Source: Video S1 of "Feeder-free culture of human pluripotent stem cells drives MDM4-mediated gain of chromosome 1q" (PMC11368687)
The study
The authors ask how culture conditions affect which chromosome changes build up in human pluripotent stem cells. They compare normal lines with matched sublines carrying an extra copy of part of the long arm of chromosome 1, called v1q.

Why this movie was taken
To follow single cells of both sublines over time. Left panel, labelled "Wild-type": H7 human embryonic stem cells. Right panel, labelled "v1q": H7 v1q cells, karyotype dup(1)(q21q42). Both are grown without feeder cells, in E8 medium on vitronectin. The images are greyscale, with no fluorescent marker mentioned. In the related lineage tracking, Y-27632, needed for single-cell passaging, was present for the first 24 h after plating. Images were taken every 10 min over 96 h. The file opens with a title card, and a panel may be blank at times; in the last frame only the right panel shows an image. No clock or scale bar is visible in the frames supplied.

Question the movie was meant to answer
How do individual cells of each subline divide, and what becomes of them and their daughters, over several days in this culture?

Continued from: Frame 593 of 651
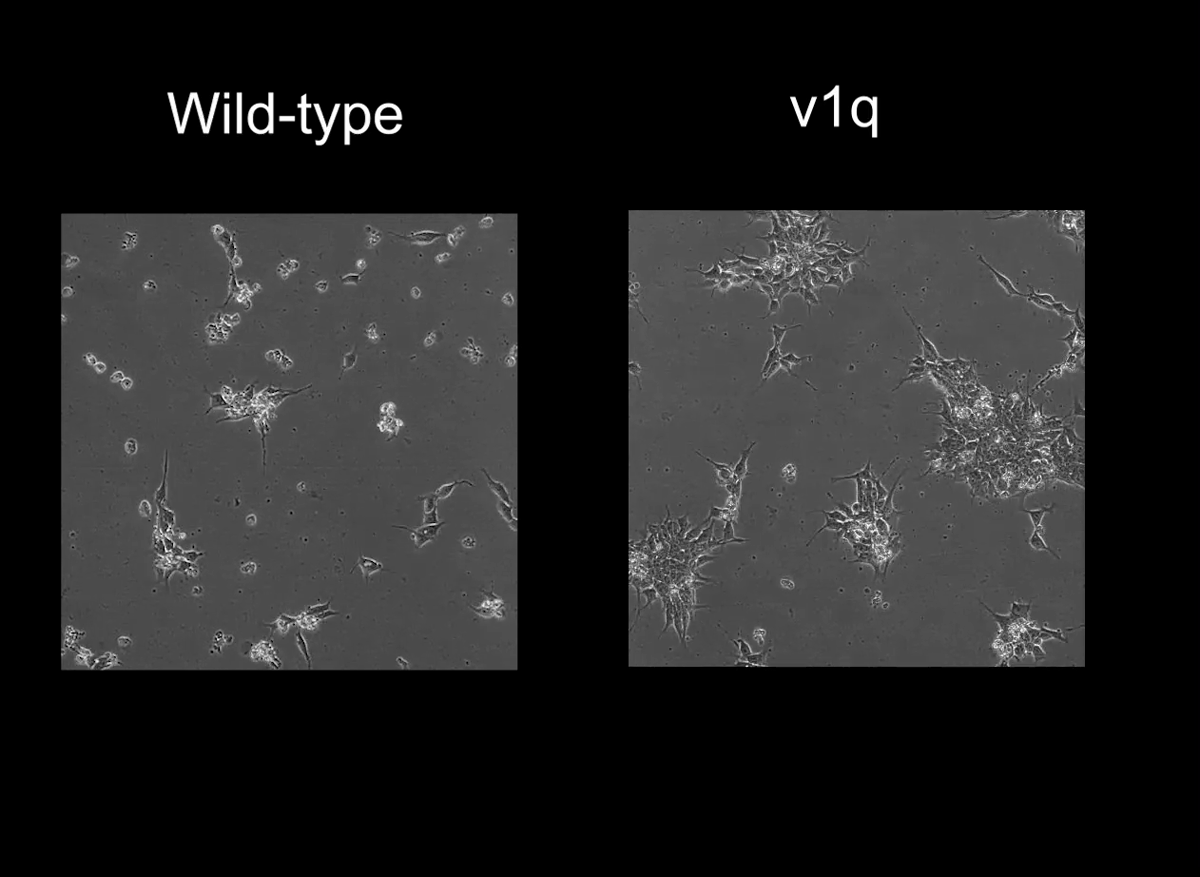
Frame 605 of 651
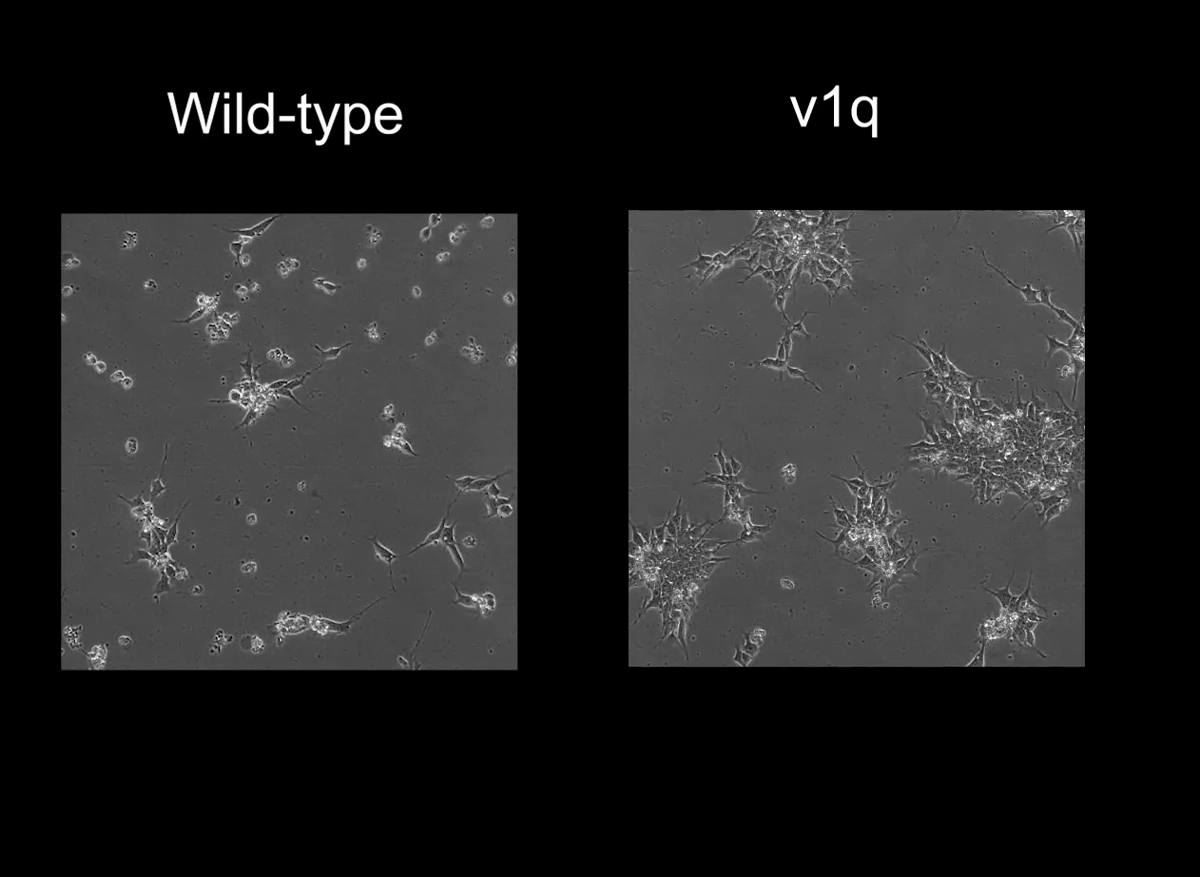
A lone wild-type cell may have attempted mitosis without visibly producing two daughters. Near the lower right group it goes from spread to a smooth sphere within about 20 min, stays round for at least an hour, then respreads as what looks like one spindle. A normal division hidden by overlapping sisters is possible, but so are mitotic slippage, failed cytokinesis (either would leave it with doubled DNA) or simple loss and recovery of adhesion. Nearer the upper edge, a wild-type spindle rounds and is followed by touching round cells, a more plausible division.

The blebbing wild-type mass on the right was not wholly dead: a living, elongated cell pushes out of it while still attached to the granular bodies. A second spindle stretches out of another granular clump toward the upper left. The lone cell that left the central cluster also crawls back to touch it.

Among v1q cells, the pair below the largest colony compacts, then seems to join its margin, while the group below the upper colony reconnects only thinly. Migration again reshapes colonies without clear births.

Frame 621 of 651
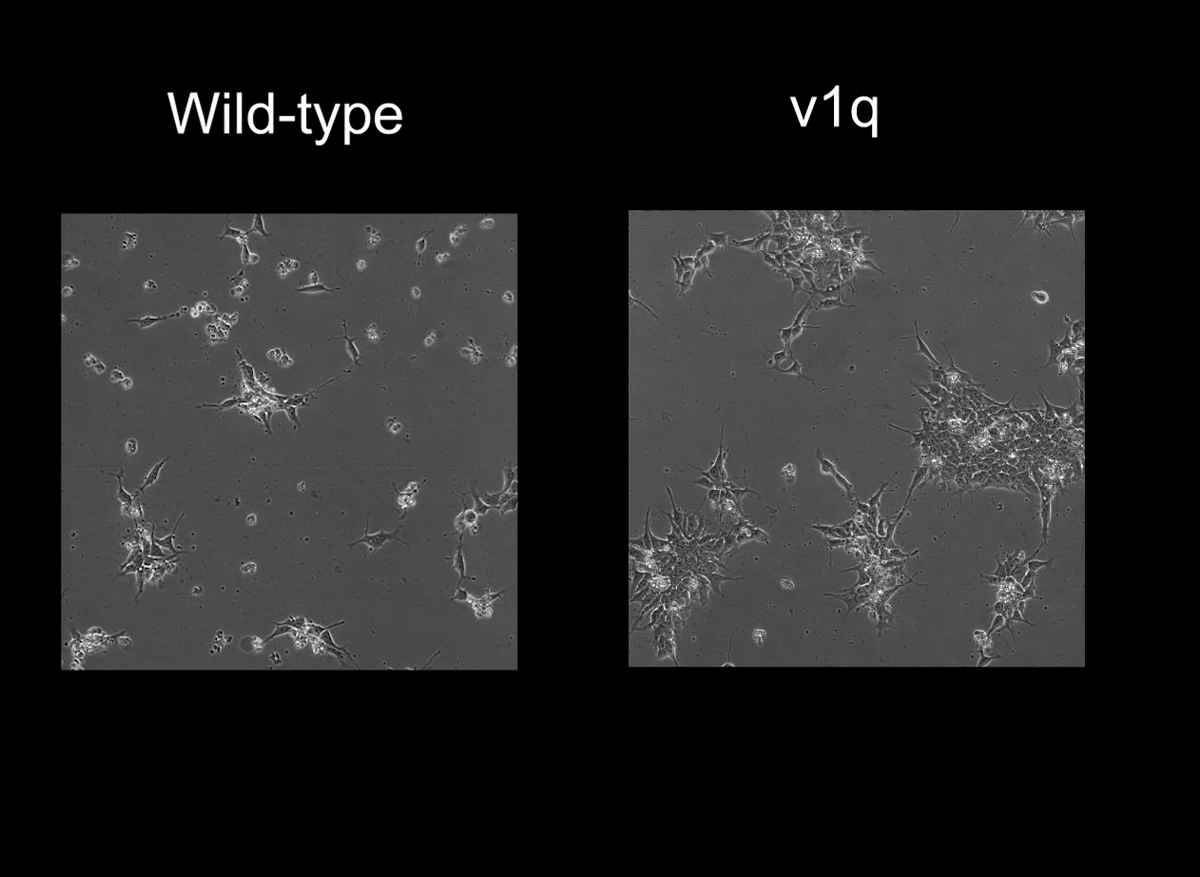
The wild-type cell that rounded without visibly dividing stays viable, flattening over about 2.7 h into one broad, many-pointed cell. A hidden sister is now less likely; slippage or failed cytokinesis would fit, though its DNA content is unknown and simple re-adhesion remains possible. In the central wild-type cluster, a smooth, round cell gives way to spread cells within about 30 min, possibly mitosis.

The spindle that emerged from the upper-left granular clump crawls clear of it, trailing a beaded tether. On the right, the cell that pushed out of the blebbing mass does not get free: it travels for hours with the granular bodies attached, leaving one behind, so living cells may haul dead material along.

Among v1q cells, the largest colony extends a downward arm that meets the lower right group, and the central cluster reconnects to it by a narrow process. Near the upper right, a chain's leading spindle separates and rounds brightly; mitosis, contraction or detachment are all possible. v1q expansion still combines proliferation with repeated protrusion and reattachment, without a clear completed division here.

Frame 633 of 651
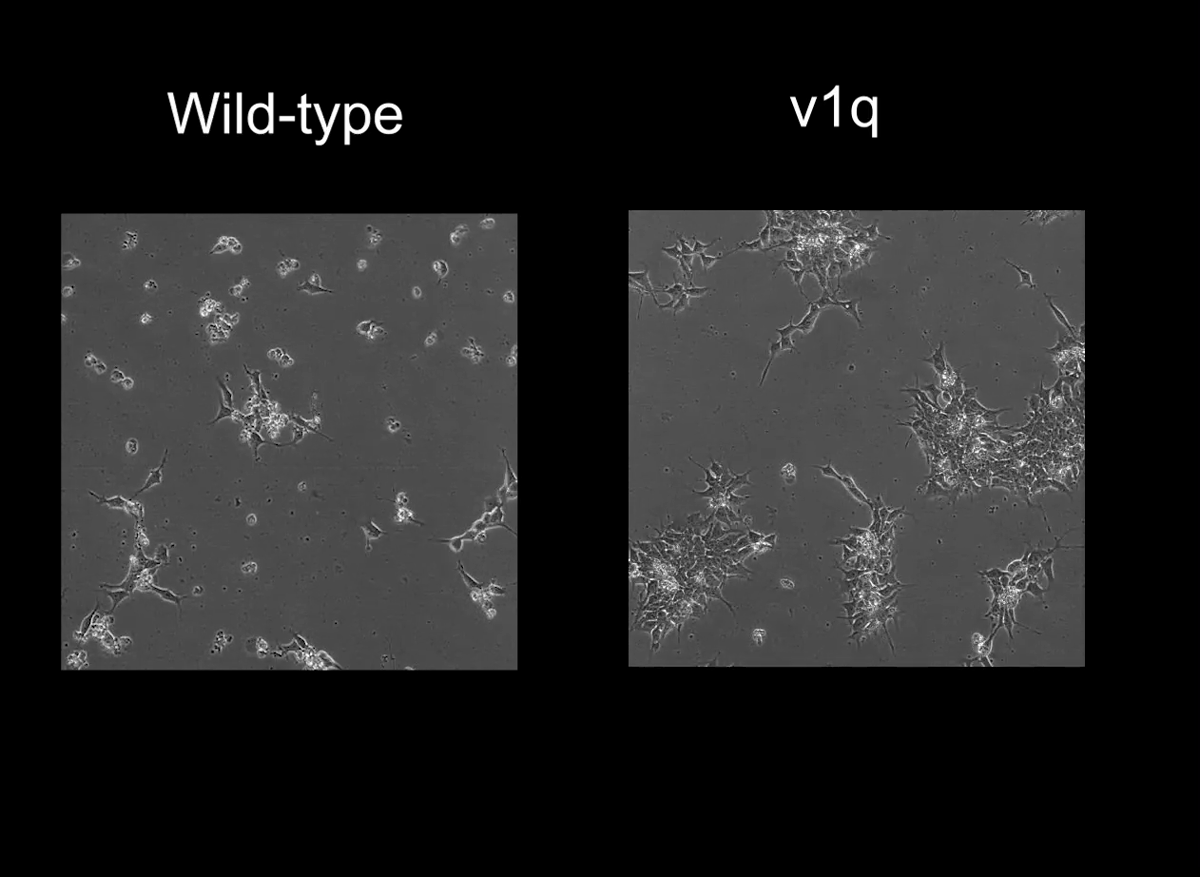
A v1q cell at upper right resolves last interval's uncertainty by dividing away from any colony. The bright sphere gives way to two touching cells within about 40 min, which respread and have drawn apart as spindles by about 2 h. Like the earlier lone divisions, it shows v1q cells dividing and rebuilding adhesions without neighbours, and here both daughters stay healthy.

The wild-type spindle that crawled clear of the upper-left clump now looks doomed: within about 20 min it rounds into a small granular body, and it stays so for over an hour, probably dying, although no division preceded it in view. Another wild-type cell loses its long tether to the central cluster and rounds beside a granular body. The group at the upper edge compacts into touching round cells of uncertain fate, while a round cell at the right gives way to a spread chain, possibly mitosis.

The largest v1q colony retracts its downward arm but merges more broadly with the right-edge group, so wide contacts may hold better than narrow bridges.

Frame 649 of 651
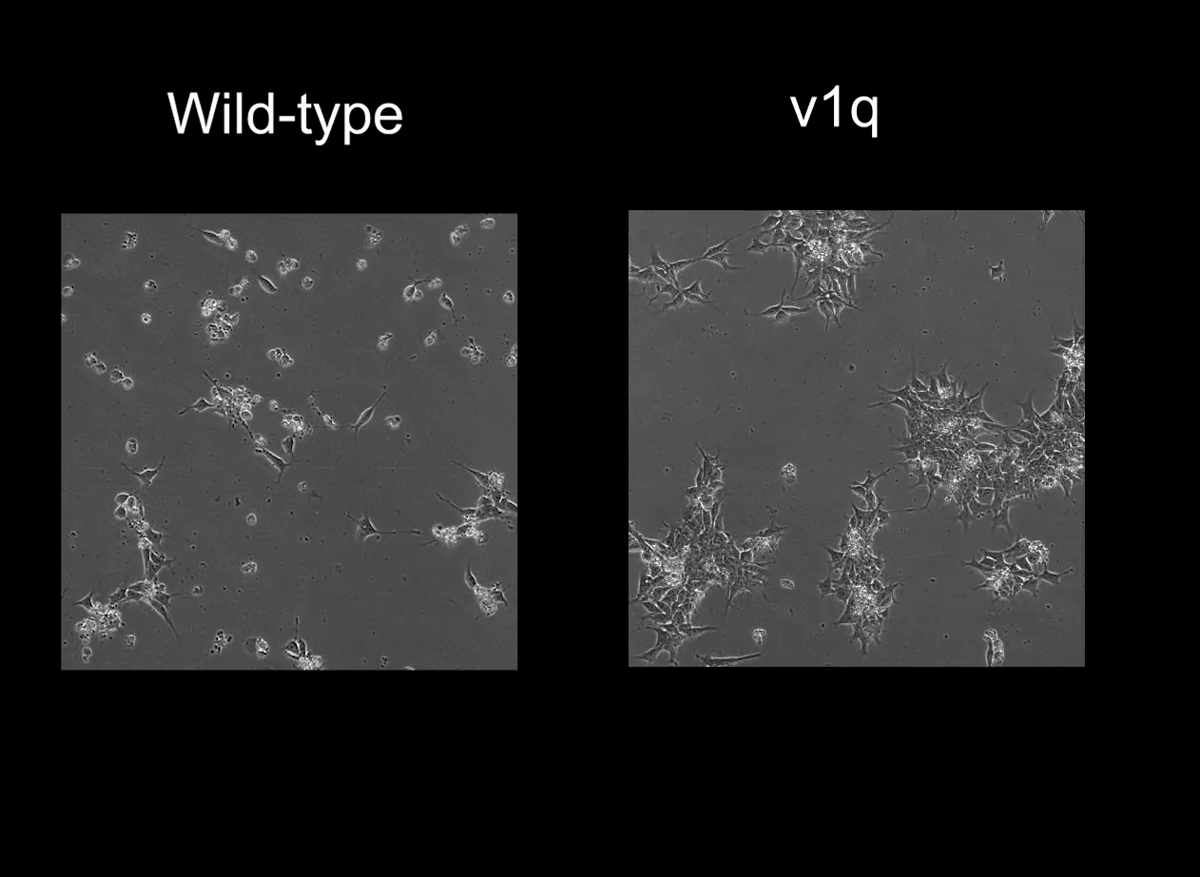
The wild-type cells are still alive and adhesive at the end, but they scatter instead of consolidating. Over about 2.7 h, the central cluster breaks apart: a spindle crawls off on a thin tether and granular clumps remain. Two compact, bright cells toward the upper right respread as spindles, so their rounding was reversible; by contrast, the spindle that shrank toward the upper left remains a small bright body four hours after it collapsed, which makes its death likely. The cell that rounded without visibly dividing stays single and reaches a long process to the right-hand chain, so any division failure has not killed it. At the top of the left chain, a cell rounds and is followed within about 50 min by touching smooth spheres, a plausible division with unknown fate.

Among v1q cells, one sister from the upper-right division appears to join the right-edge colony; the other stays alone and contracts into a spiky cell. The chain below the upper colony is pulled back in, probably by actomyosin tension across cadherin junctions, and the central cluster again touches the largest colony. At the upper edge of the lower right group, cells become a large blebbing, granular mass within about 20 min and have not recovered over an hour later, while an older granular piece parts from the bottom of that group. v1q losses probably continue within its much larger population.

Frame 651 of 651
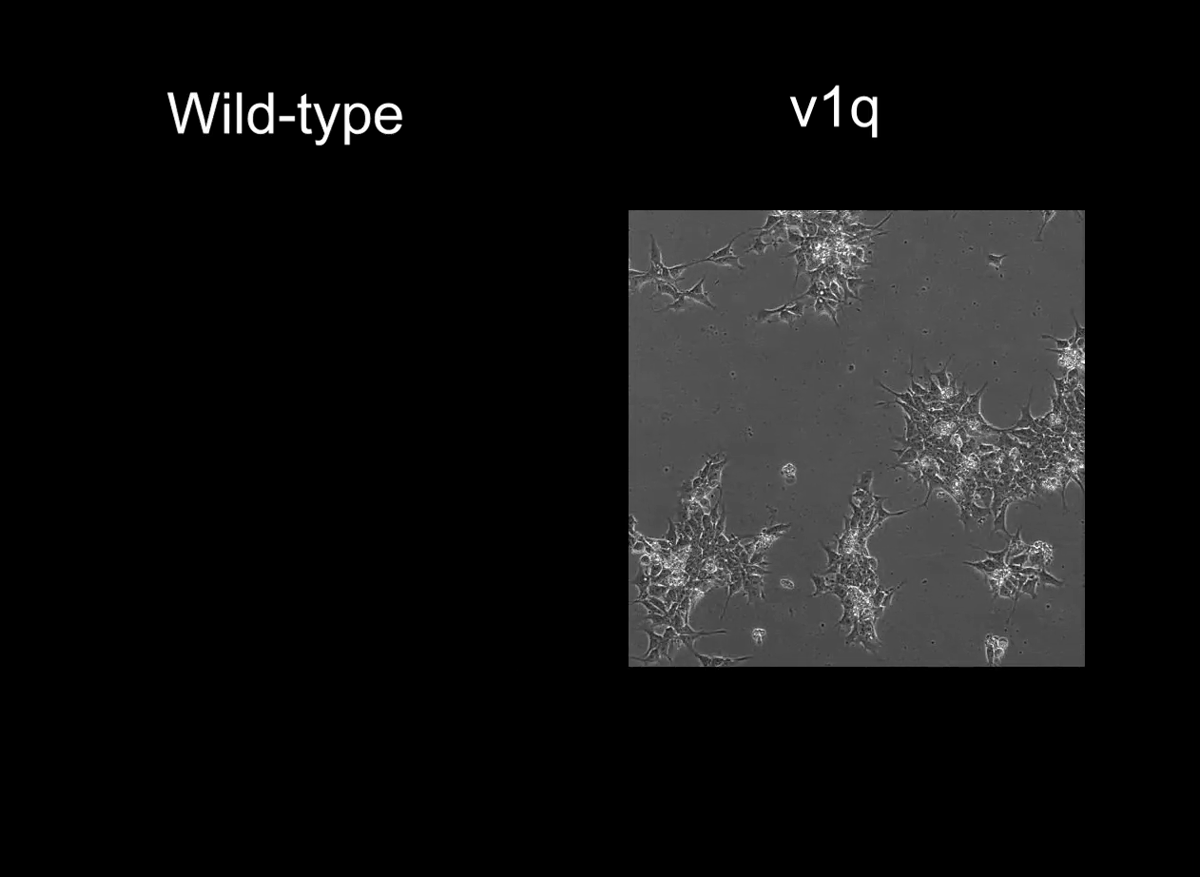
The v1q cells end the movie as large, still-motile colonies. Over about 20 min the lone upper-right sister respreads from a spiky shape into a small triangle, so its contraction was reversible, and the central cluster reshapes while still reaching toward the largest colony by a narrow process. Bright, round cells inside that colony could be in mitosis or dying. The granular mass on the lower right group, and the piece that parted from it, stay rounded and lumpy, consistent with death but not proof of it.

The wild-type panel is blank because its recording, which started first, has ended; it does not show cell loss.

Overall, both sublines attached sparsely, and both divided and died. The area of moving wild-type cells fell from about 6% of the field to 4% by 31 h, then recovered to about 11%; v1q rose from about 6% to about 30%. Several clean wild-type divisions left two dead daughters, whereas no daughter of the lone v1q divisions died while it could be followed soon afterwards. Better survival, including of daughters, is the likeliest main cause, with migration contributing. Faster cycling remains untested without full lineages, and roles for MDM4, MCL1 or replication stress remain guesses.

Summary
Human pluripotent stem cells grip vitronectin, crawl, adhere to neighbours and divide, but stress readily kills them, so population growth depends on births exceeding deaths. Both sublines began as about thirty sparse, spiky cells (frames 75–77). By about 14 h (frame 159) they had elongated, and wild-type losses were clear although wild-type cells were dividing. By about 27 h (frame 241) about 20 living wild-type cells remained among granular bodies, while v1q had roughly 50, partly by division. Moving wild-type cells covered about 6% of the field at the start, 4% at 31 h and 11% at the end; v1q rose from about 6% to about 30%. So wild-type recovered slowly, with deaths offsetting much of its division, while v1q built large colonies from about 55 h (frame 405). v1q cells also died and repeatedly made, broke and re-formed bridges. The wild-type recording ended first, its cells alive but scattered in frame 649. Better v1q survival is the likeliest cause. In other 1q-gain lines extra MDM4 lowers p53-driven death after DNA damage [PMC11582570], but nothing here tests that.

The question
The movie answers this partly. Both sublines divide cleanly, even alone: a cell rounds, splits into touching spheres and respreads as two linked sisters, mostly within one to two hours. The daughters' fates differ. Lone or newly isolated v1q cells did this around frames 165, 209, 231, 279, 519, 569 and 623, and no daughter was seen to die in the hours it could be followed. Two sisters born near frame 211 divided again about 22 and 24 h later. In wild-type, both daughters died about 2.3 h after a division at frame 197 and within 3.7 h of one near 377; at the left edge, two divisions (frames 535 and 549) left four dead daughters by 555. Other wild-type daughters survived for hours (frames 85, 169, 195, 309), so death after division is common but not universal. Such deaths in normal lines, relieved in adapted variants, are known [PMC4110749]. Crowding, migration and cells crossing the field edge prevent full lineages, so cycle length cannot be compared between sublines, nor death per division counted.

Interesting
1. Sister wild-type cells died together after looking healthy for hours (frames 197–211, 535–547). That suggests damage inherited from the mother, perhaps under-replicated or mis-segregated DNA, although a shared local stress would also fit. Confidence is high for the paired deaths and low for the cause. H2B, 53BP1 and p53 reporters, with and without MDM4 knockdown in v1q, would test it.

2. Granular blebbing was not always death. A live wild-type cell emerged from a blebbing mass (frames 587–607), and crawling cells picked up and carried old dead bodies (v1q, frames 255–271; wild-type, 437–477), which made living groups look granular. Confidence is high for the carrying and moderate for the recovery. Caspase-3/7 and membrane-integrity reporters would separate contraction, debris and death.

3. One wild-type cell stayed round for at least an hour, then respread as a single broad cell (frames 593–621) and survived to 649. Mitotic slippage or failed cytokinesis could have doubled its genome; simple re-adhesion is also possible. Confidence is low. H2B and membrane reporters, followed by DNA-content measurement, would test it.

4. v1q colonies repeatedly bridged, split and merged (frames 477–651), so they are not reliable clones, and traction seems to outpull narrow junctions. Confidence is high for the mixing and low for the mechanism. Mixed fluorescent founders would measure mixing; E-cadherin imaging, traction microscopy and myosin inhibition would test the mechanism in both sublines.

